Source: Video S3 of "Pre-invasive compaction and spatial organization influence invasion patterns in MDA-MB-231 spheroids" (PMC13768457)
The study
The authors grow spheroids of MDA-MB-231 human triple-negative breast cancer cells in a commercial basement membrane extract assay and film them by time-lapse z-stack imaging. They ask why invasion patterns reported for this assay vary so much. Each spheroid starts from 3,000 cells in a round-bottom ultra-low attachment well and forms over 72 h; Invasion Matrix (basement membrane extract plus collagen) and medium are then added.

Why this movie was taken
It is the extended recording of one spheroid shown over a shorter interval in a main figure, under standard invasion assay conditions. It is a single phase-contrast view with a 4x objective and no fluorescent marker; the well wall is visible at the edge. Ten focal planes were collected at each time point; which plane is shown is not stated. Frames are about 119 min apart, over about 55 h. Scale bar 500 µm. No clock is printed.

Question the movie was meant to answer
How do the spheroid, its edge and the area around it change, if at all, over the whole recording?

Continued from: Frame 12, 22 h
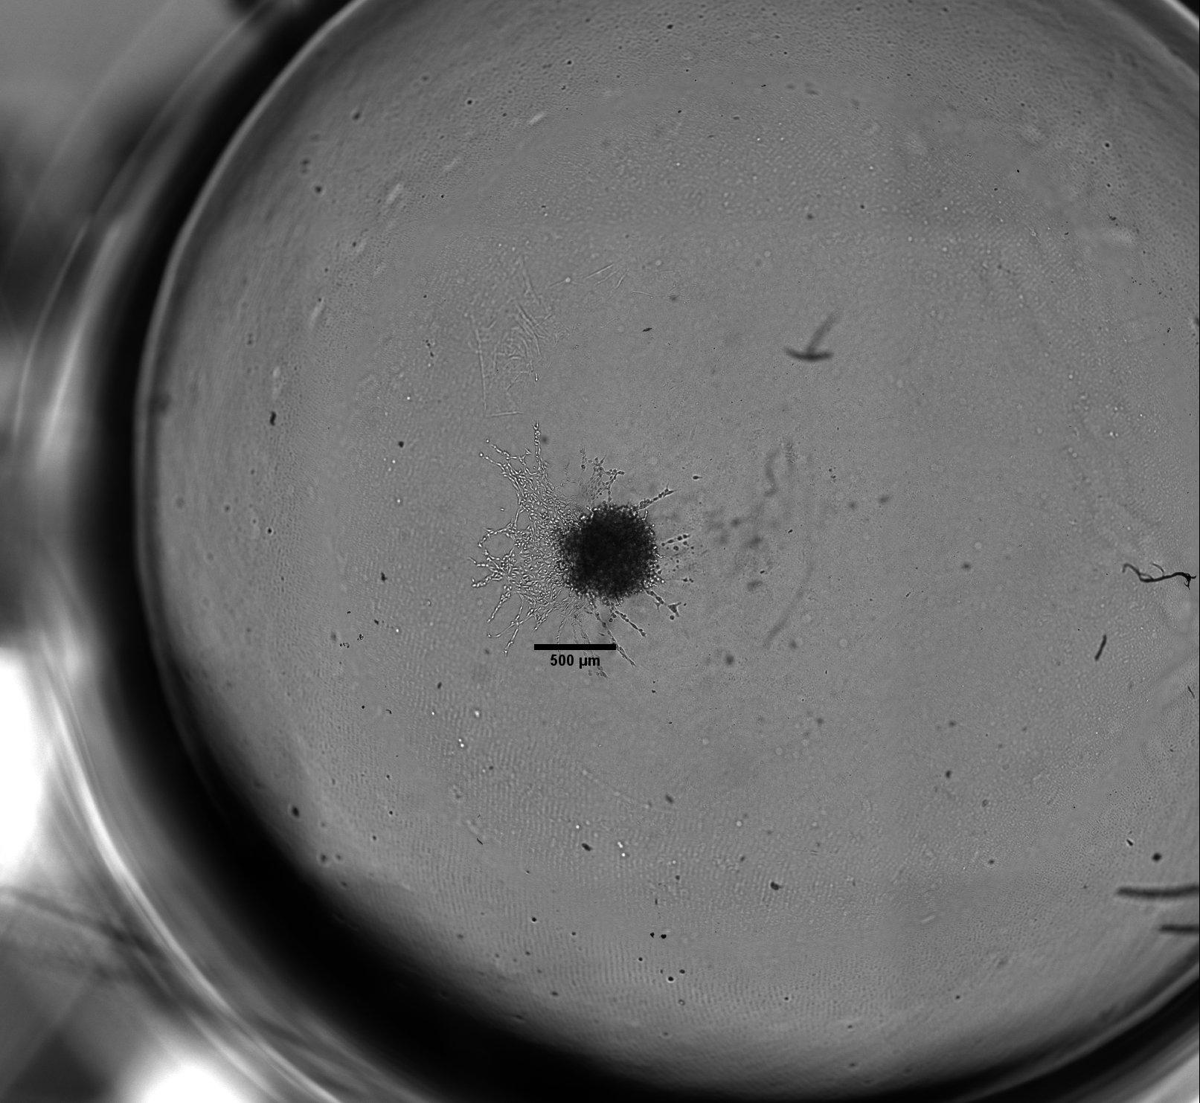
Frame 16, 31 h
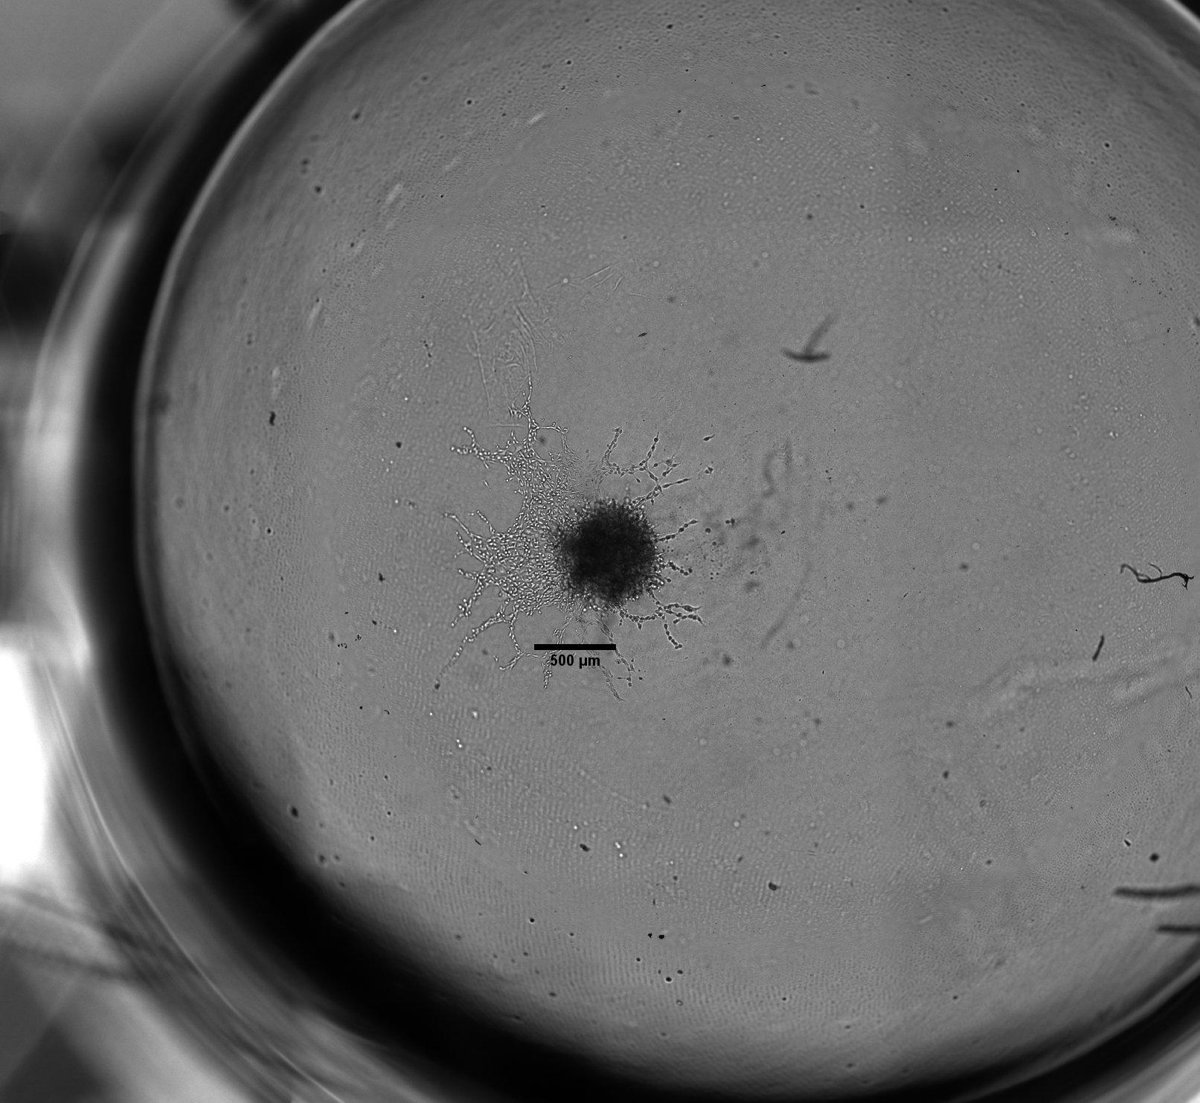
Invasion continues from both flanks, but strands on the fan side advance unevenly. The fastest strand gains about 400 µm in 9 h (near 45 µm/h) and ends roughly 1 mm from the core, while neighbouring tips gain about 150–300 µm. Such differences between neighbours suggest that local path and leader behaviour matter more than one shared speed.

Behind the tips, cells crowd the base of the fan and fill open patches that had been ringed by rows, making a nearly continuous layer there. Followers arriving from the core probably supply most of them; division may contribute, but none can be resolved.

On the opposite flank, cells form more and longer beaded, branched strands, many now 400–500 µm from the core and one near 650 µm.

The core grows by another 4–5% despite this outflow, perhaps because its cells divide or because it flattens and loosens. Its slow shift away from the fan continues, by about 13 µm. The gel is being pulled from farther away: a body near 1 mm has moved about 75 µm toward the spheroid since the start, and one at 1.4 mm about 40 µm, while floor marks stay put. The fold-like bands near the well wall have spread and changed, probably as the gel shifts.

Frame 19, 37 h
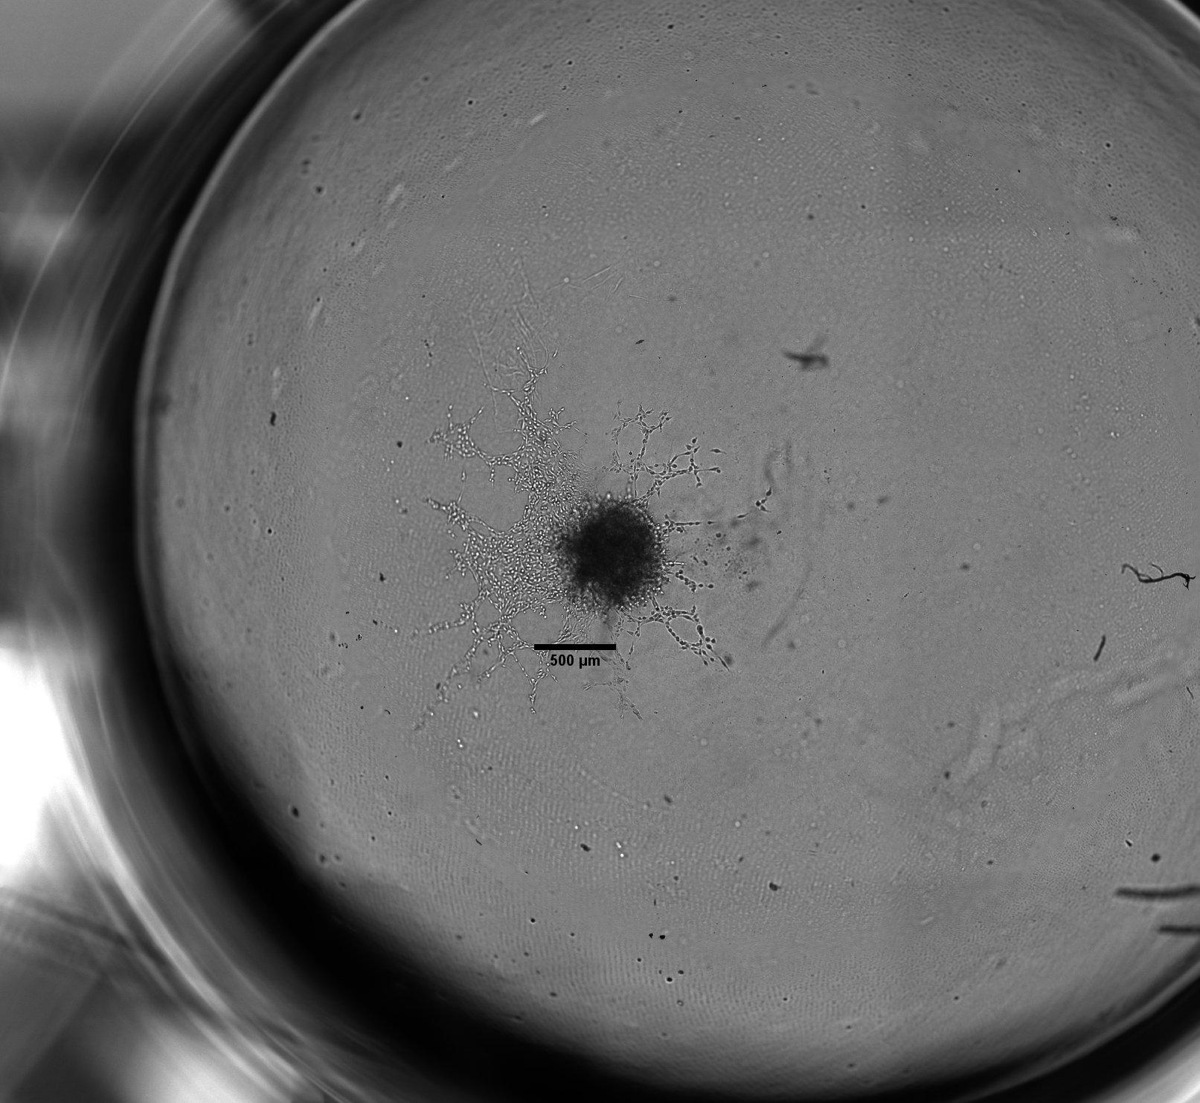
Cells are still leaving on both flanks, and the strands are now thickening as well as lengthening. On the fan side, the longest strand advances another 250–300 µm in 6 h, again near 45 µm/h, and ends about 1.3 mm from the core, while others gain nearer 150 µm. Behind these leaders, narrow rows have become bands several cells wide, and one far branch carries a small cluster. This fits followers catching up along opened paths, possibly with some division.

One of those slower strands extends by roughly 170 µm into a set of faint lines. The lines were there before its cells arrived, but they are not fixed: the nearest have slid about 50 µm toward the spheroid in 6 h, while the farthest hardly move. They are therefore probably matrix fibres or creases under tension, which could guide the strand, though chance alignment remains possible.

On the opposite flank, beaded strands branch further, and two neighbours meet by 35 h to enclose a loop; one broken file reaches about 750 µm. The core grows by about 3–4%. Bodies about 1 and 1.4 mm from its centre move another 40–50 µm inward in 6 h, faster than before, so gel contraction is accelerating as the invaded area grows.

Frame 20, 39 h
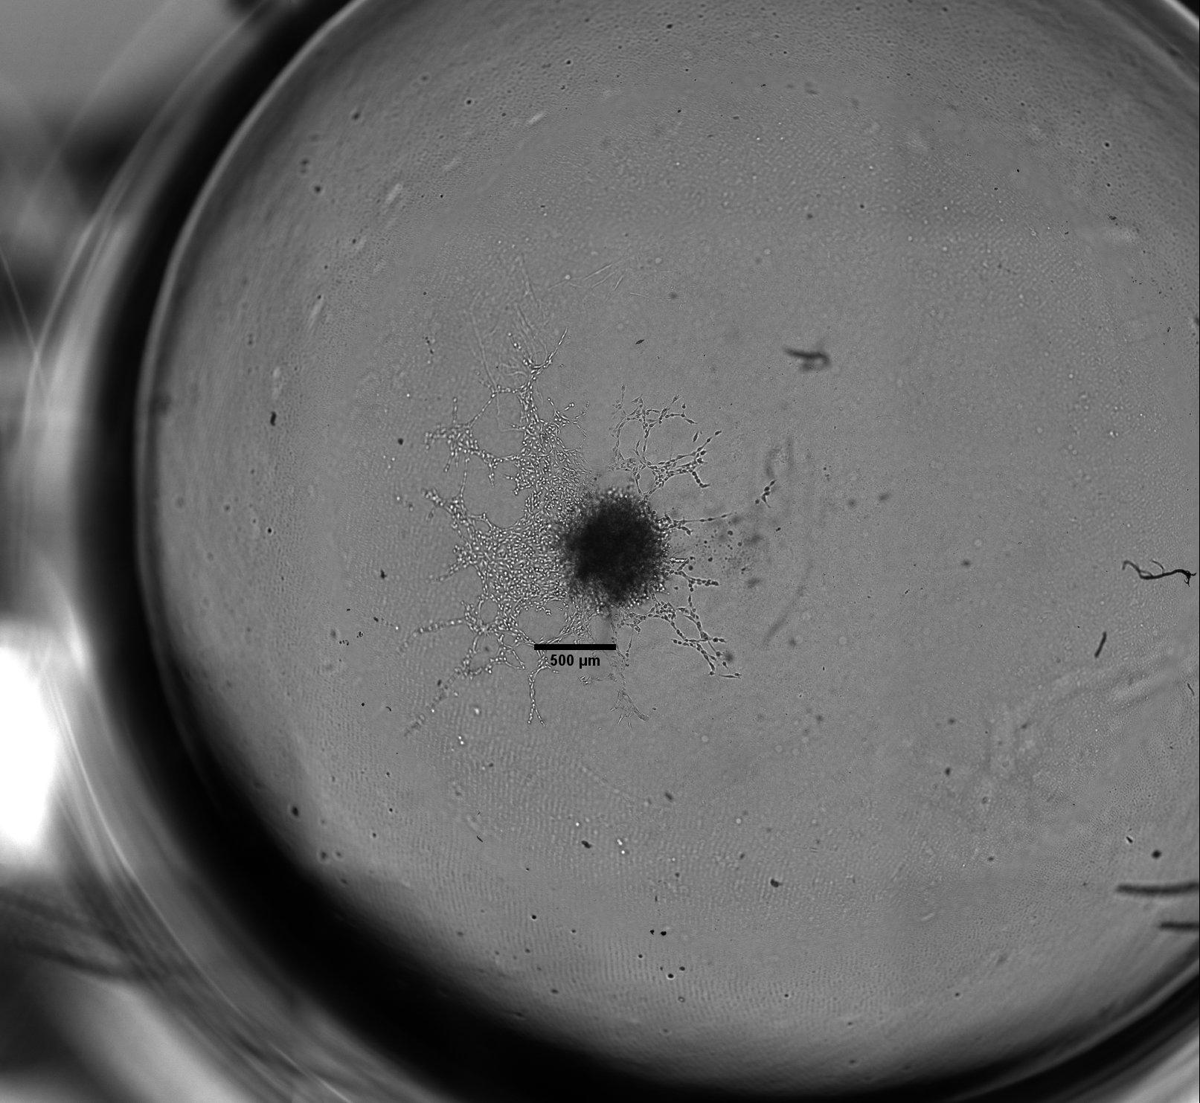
The invading strands keep lengthening, but unevenly, and over these two hours cells mostly extend and rearrange existing paths. On the fan side, the outermost cells of one diagonal strand advance about 70–100 µm past fixed well marks, a pace of roughly 35–50 µm/h, similar to earlier fast leaders. A neighbouring strand gains less outward distance, and its end bends to one side. Its leader has probably turned onto another track or probed for a new grip, although a second cell coming into focus could give the same bend.

Behind these tips, cells still ring a rounded gap that has hardly changed, so such openings can persist even while followers crowd nearby. On the opposite flank, curved rows nearest the fan now more fully outline an open loop, probably as neighbouring branches meet; overlap at different depths remains possible. The core continues its slow widening, by about 2%, so outgrowth still causes no depletion. Bodies in the gel more than 1 mm away move another 10–20 µm toward it, so pulling continues.

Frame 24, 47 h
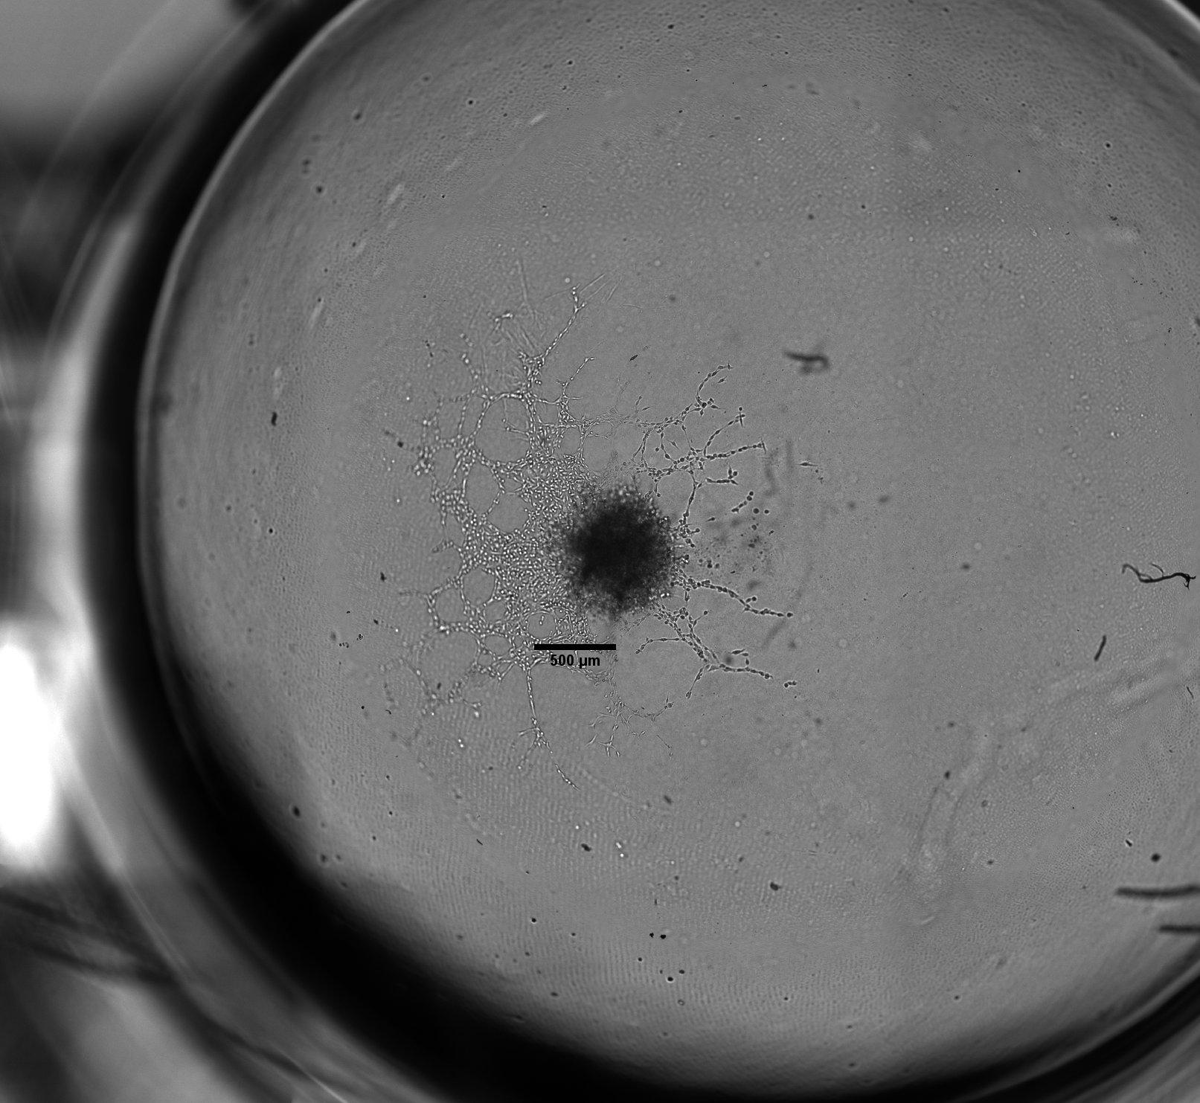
Fan-side cells are building a network while some leaders still advance. At 39 h they ringed only a few gaps; from about 43 h neighbouring strands join sideways, and by 47 h chains of cells enclose a dozen or so rounded openings, the largest about 350 µm across. Many are bays between strands that have been closed off, and the crowded layer beside the core stays largely filled. MDA-MB-231 cells are known to form such networks on basement membrane gels (PMC4484441). Here, cells probably pull matrix and neighbours into taut cords, though gaps could also follow local matrix loss.

The diagonal strand that led at 39 h loosens into scattered cells and side branches, but two other fan strands each gain about 230–250 µm (near 30 µm/h), one ending about 1.3 mm from the core. On the opposite flank, two strands gain roughly 270 and 450 µm (35–55 µm/h); a small detached group leads the longest, about 1 mm out.

The core rim now bristles with short projections and is about 5% wider, perhaps a new wave of cells leaving. A body 1.3 mm from the centre moves almost 90 µm inward in 8 h and a distant, fold-like band changes shape, so cells are now dragging gel far beyond most strands.

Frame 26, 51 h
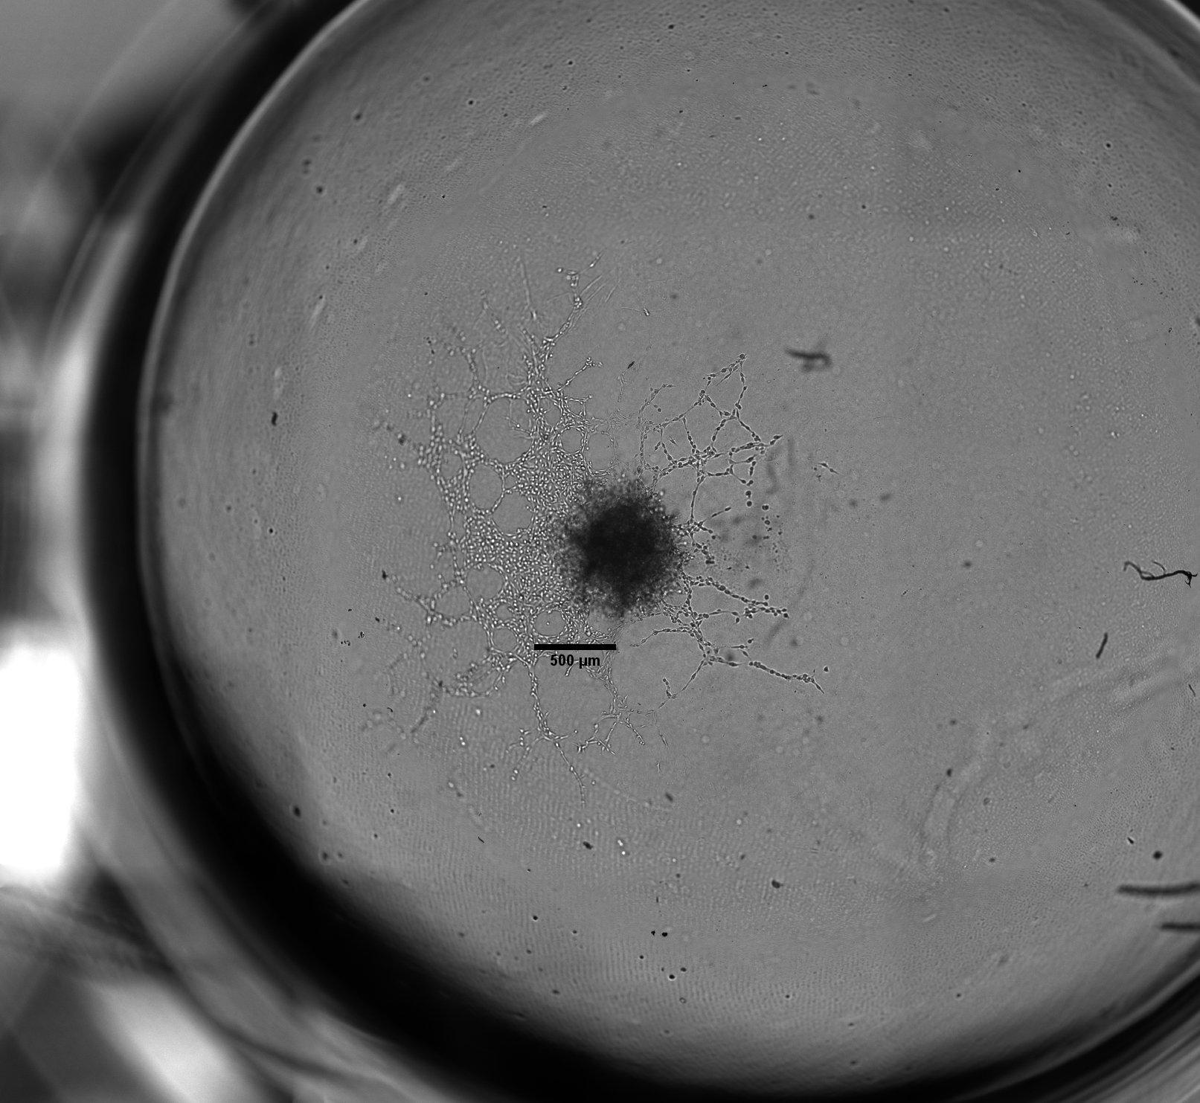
Network building is now widespread on the opposite flank, where cells had closed only a few loops by 47 h. Beaded branches that still had free ends there join by 49–51 h, roughly doubling the number of polygonal openings. Leaders probably meet other strands or follow cords of matrix pulled taut between them, although strands at different depths could appear joined. Directional invasion still continues alongside this: the longest strand on this flank gains about 140 µm (near 35 µm/h), catches up with the cells that had run ahead of it and ends almost 1.2 mm from the core edge, while its neighbour's tip stalls.

On the fan side, most openings persist, and the longest leader still gains about 140 µm, ending nearly 1.5 mm out. A strand that pointed outward now bends and links sideways around a larger gap, so cells keep remodelling existing paths.

The core's bristly rim thickens, widening the aggregate by about 3% in 4 h. This strengthens the idea of a new wave of cells leaving, though loosening, settling or division at the edge could contribute. A body that began 1.4 mm away moves about 65 µm inward in the same 4 h, its fastest pace so far, so gel contraction is still strengthening.

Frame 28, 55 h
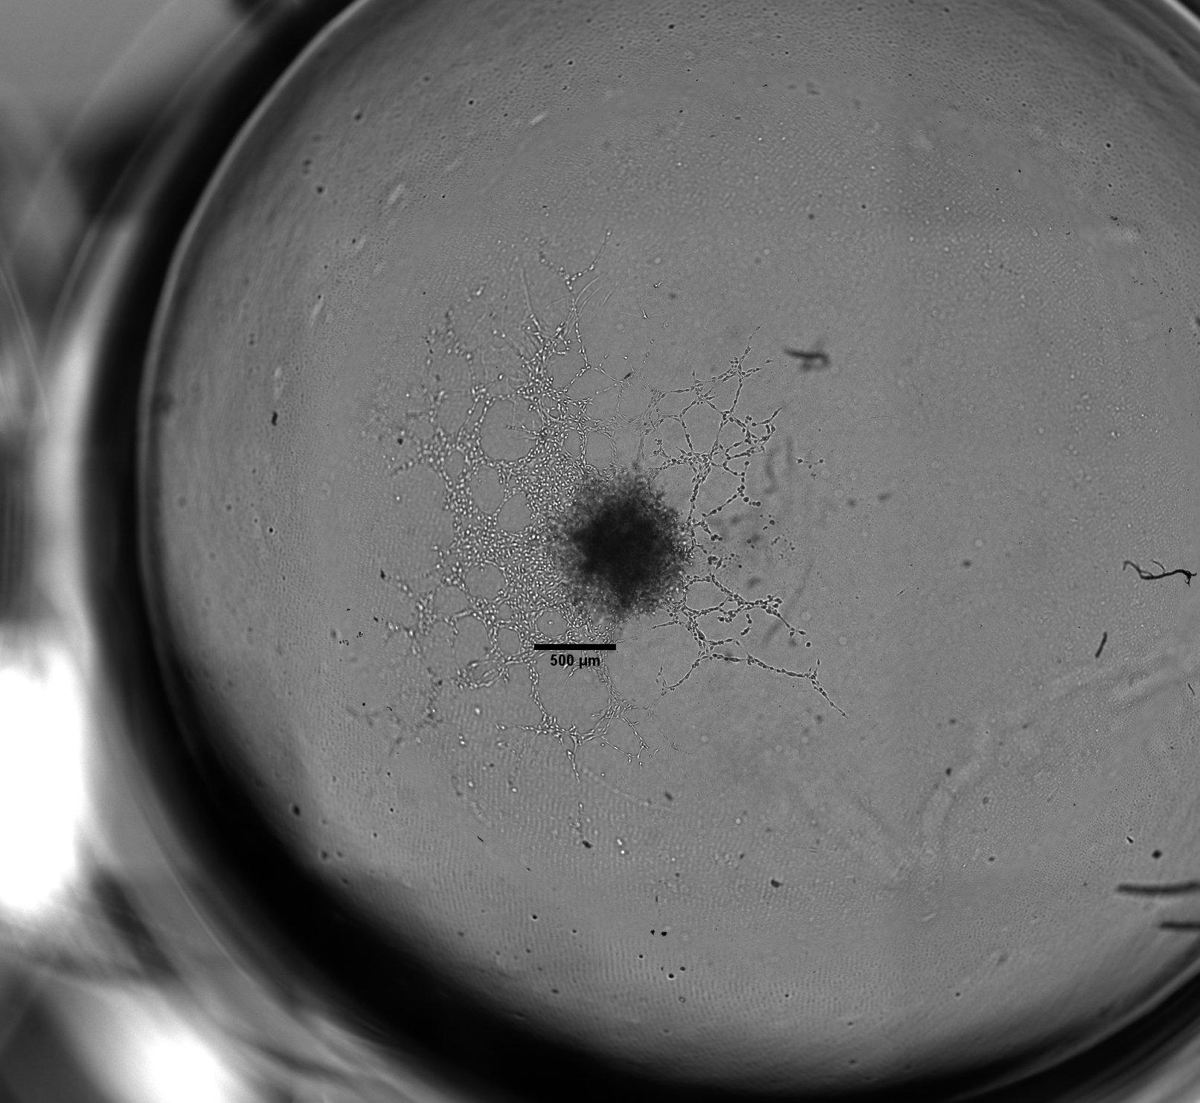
The core is loosening at its rim while many outer cells remodel their network. A fuzzy, bristly halo widens on most sides, bringing the aggregate to about 760 µm on average and just over 800 µm at its widest. Such a broad spread fits many rim cells pushing short protrusions into the surrounding gel, a slower mode than the early strands, although settling or division could also contribute.

On the opposite flank, the leading strand gains about another 200 µm, near 50 µm/h, while the neighbour that had stalled extends again, bending toward it. Cells there keep most openings but shift the cords between them. On the fan side, openings persist and many outer branches bend, shorten or fork, so traction probably reshapes them more than it extends them; one leader still gains about 120 µm and ends almost 1.6 mm out.

A body that began 1.4 mm from the spheroid has now been drawn in by about 330 µm, and others on the opposite side by 180–250 µm, while floor marks stay put: the cells have contracted the gel over a millimetre or more. The core itself sits about 120 µm farther from the fan than at the start, as uneven pulling or lopsided growth would produce. Over 55 h, this one spheroid invaded unevenly, first from one flank and then the other, while networks, a wider rim and gel contraction developed.

